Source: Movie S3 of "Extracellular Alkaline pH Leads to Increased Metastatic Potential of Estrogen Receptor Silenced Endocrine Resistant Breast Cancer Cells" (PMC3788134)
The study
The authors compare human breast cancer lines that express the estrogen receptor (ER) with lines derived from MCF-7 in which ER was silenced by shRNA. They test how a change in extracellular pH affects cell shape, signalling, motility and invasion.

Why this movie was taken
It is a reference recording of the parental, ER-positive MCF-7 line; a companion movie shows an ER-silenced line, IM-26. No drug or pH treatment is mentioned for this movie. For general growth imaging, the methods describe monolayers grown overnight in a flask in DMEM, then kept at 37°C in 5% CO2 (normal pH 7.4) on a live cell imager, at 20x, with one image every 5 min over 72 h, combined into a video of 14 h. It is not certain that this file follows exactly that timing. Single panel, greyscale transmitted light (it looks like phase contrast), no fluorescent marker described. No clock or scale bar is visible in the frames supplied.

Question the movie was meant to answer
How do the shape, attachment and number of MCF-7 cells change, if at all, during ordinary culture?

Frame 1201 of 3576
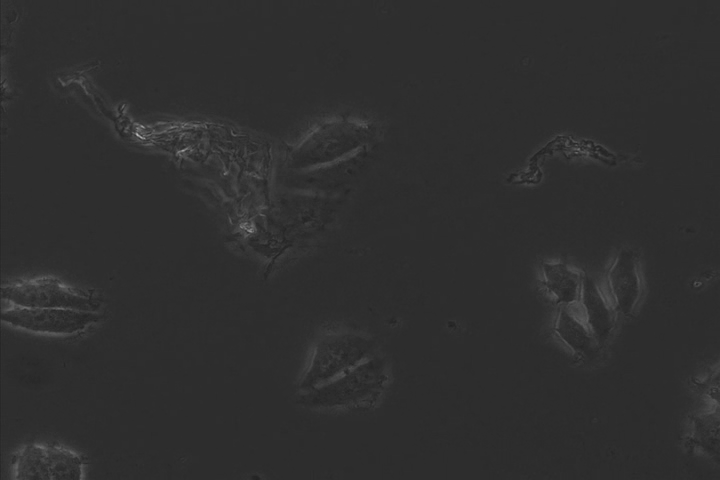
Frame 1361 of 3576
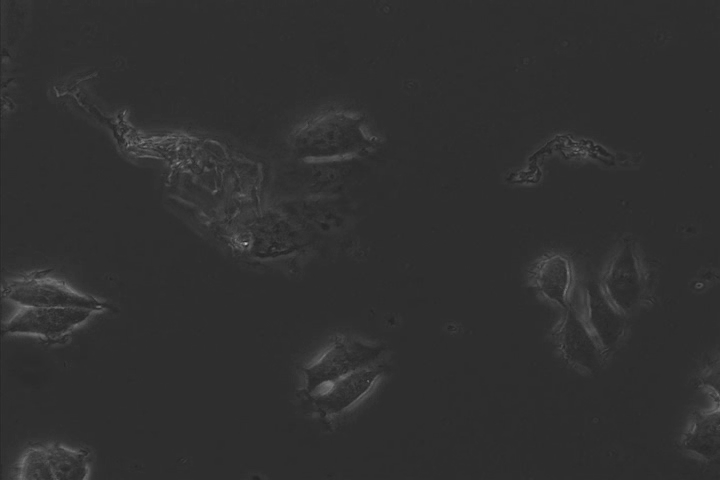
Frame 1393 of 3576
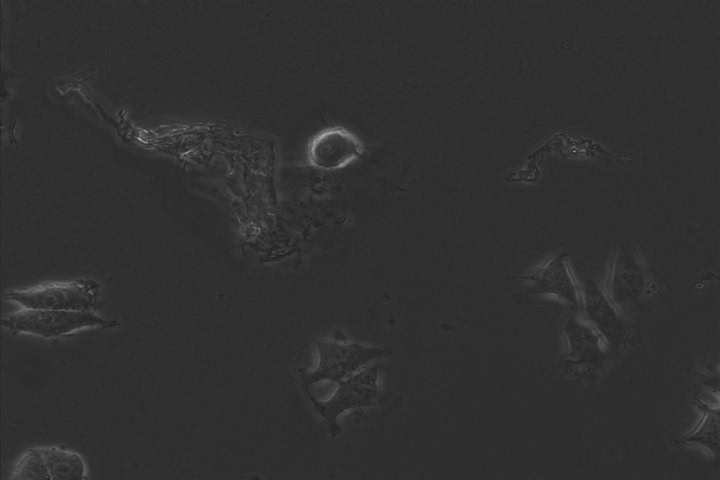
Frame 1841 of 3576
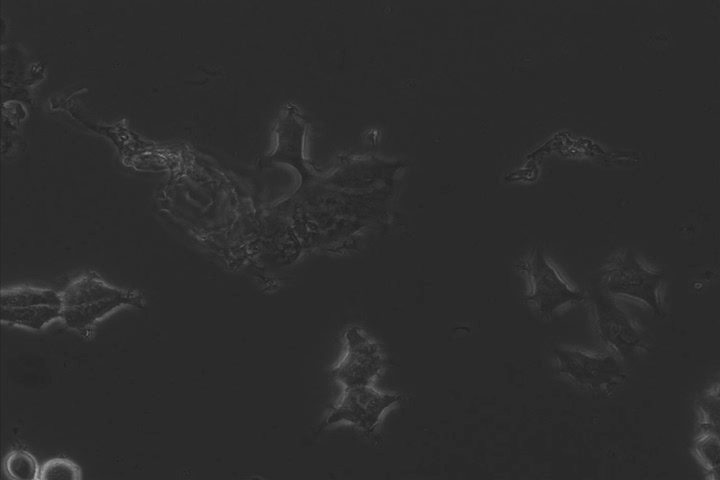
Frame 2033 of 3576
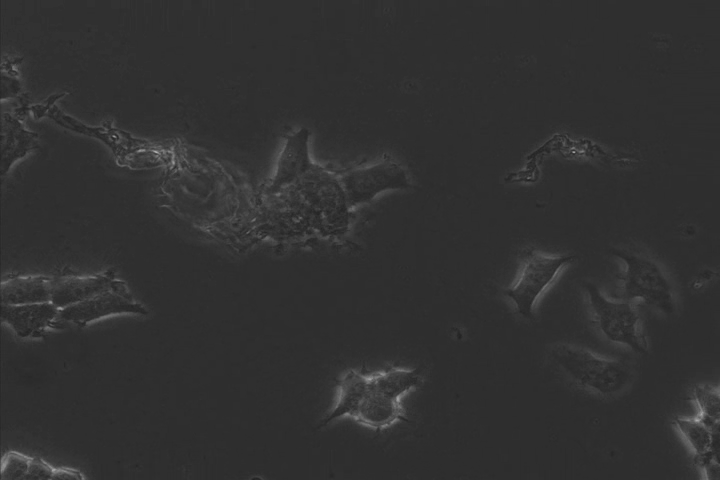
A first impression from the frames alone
A loose, elongated phenotype persists through two generations of one family. Seen: the two right-hand cells separate before dividing. Their four daughters stay gapped and spindle-like, and the eight descendants at 3569 are still slender with open slits, covering a clearly wider area than the roughly eight-cell leftmost island, which is polygonal and tightly seamed. All share one dish and medium. Inference: the parental ER-positive line may contain a heritable low-cohesion state, which matters because this movie is the baseline for a more scattered ER-silenced line. Local substrate or early chance separation could also explain it.

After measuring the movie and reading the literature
One breast-cancer cell family stays loosely packed
In an ordinary culture of MCF-7 breast cancer cells, one of three measured families drifted into a gapped, spread-out group for much of a cell cycle while the other two stayed packed, but one family cannot show that the trait is inherited.

Whether the looseness is heritable cannot be tested here: there is one loose family, no replating and no marker. What is seen is narrower. One of three measured MCF-7 families becomes widely spaced during its four-cell stage while two stay packed.

Measured automatically at matched age after division, the right family fills 0.81 of its hull at 150-450 frames, falls to 0.61, 0.54 and 0.51, and recovers to 0.67 before the next division. The left and lower families stay at 0.85-0.89 throughout (threshold 0.07). Hand tracing agrees: at 1945 and 2401 contact is 0.00-0.02 and packing 0.35-0.41, against 0.25-0.37 and 0.62-0.70 in the other islands. Same-frame neighbours with single seams argue against focus as the cause.

Several results count against a persistent phenotype. The daughters begin nearly as joined as the left family's, and at the lowest threshold they start fuller and end level with it. Hull area per cell is no larger than in the left family until late. The automatic test also misses the founders' narrow opening, so it speaks only about wide gaps. At eight cells, packing and contact match the left island (0.41 v 0.45; 0.06 v 0.07), although elongation and hull per cell differ; the left island had just divided and only six of its cells could be traced.

The founders were not loose at the start. They shared an ordinary seam through frame 523. It doubled at 535-547 and was 17-22 pixels wide by 559-583, more than 200 frames before rounding at about 780. They touched again intermittently. The state was therefore acquired during filming. Division was not faster: rounding windows are about 1,800 frames apart in both right and left families.

The simplest reading, an inference, is chance parting plus history: cells with few contacts spread and lengthen, which keeps them apart. Other families show a shorter, reversible form, judged by eye. A shared change of cell state remains possible, since interiors also look smoother, and local substrate is untested.

In what I read, the paper uses the movie only to illustrate mitotic rounding, and the three figures viewed do not show this recording. Loose MCF-7 subpopulations are already in print, as are morphologically distinct sublines from one batch. What is left as new is the filmed time course in one unselected family. The deciding test is to follow many families, ask whether relatives are more alike than equally spaced non-relatives, then replate and stain for E-cadherin and ER.

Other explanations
(1) Lasting lineage-shared cell state (genetic, epigenetic or partial EMT), about 22%. For: both founders and their daughters loosen; smoother interiors; less cohesive MCF-7 subpopulations are in print (PMC3357940). Against: founders tight for 500+ frames; daughters not wide apart at first; gaps rise and fall within the cycle; eight-cell packing equals the left island; n = 1 family; no marker. (2) Local substrate or surroundings, about 13%. For: relatives share one isolated patch. Against: corner cells nearby stay joined; founders were tight on the same spot. Untested. (3) Focus, halo or compression, about 3%. For: focus softens near onset and the automatic value depends on threshold. Against: the ordering holds at all three thresholds in the 450-1350 bins, gaps reach 17 px, and same-frame neighbours keep single seams. (4) Faster division: not supported; rounding windows are about 1,800 frames apart in both families. (5) pH-driven contractolation: not supported; it rounds cells within minutes and is reported absent in MCF-7.

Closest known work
Nearest: PMC3357940 (passages opened). Parental MCF-7 colonies are compact with a few fibroblastoid border cells that moved away; the selected subpopulation MCF-7A3 makes non-compact colonies without tight contacts even unstimulated. Same: low-cohesion cells within MCF-7. Differs: selected subline, still images. Left as new: only the filmed time course of loosening in one unselected family. PMC4960662 (passages opened): one ATCC batch gave aggregating and flat cobblestone sublines with genomic differences; differs in comparing cultures, not a filmed family. Not opened, abstract openings only: PMC3087322 (invasive subpopulations selected from MCF-7), PMC7132200 (E-cadherin falls during mitotic rounding in Drosophila), PMC8945776 (modelling of epithelial-mesenchymal heterogeneity in PMC42-LA).

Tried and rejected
First automatic footprint rejected: its region took in debris and neighbours. Replaced by a check, which masks these but fails to detect the founders' narrow opening and depends on threshold. Texture downgraded because it depends on focus and thickness. Kymograph failed for memory, rerun in a check. Faster growth of the loose family tested and not supported. Real time uncertain: 5 min x 72 h = 864 images would make one file frame about 1.2 min and one cycle about 36 h, whereas the paper states about 12-18 h for division. My first draft said the daughters stayed gapped for a whole cycle; a check narrowed this.

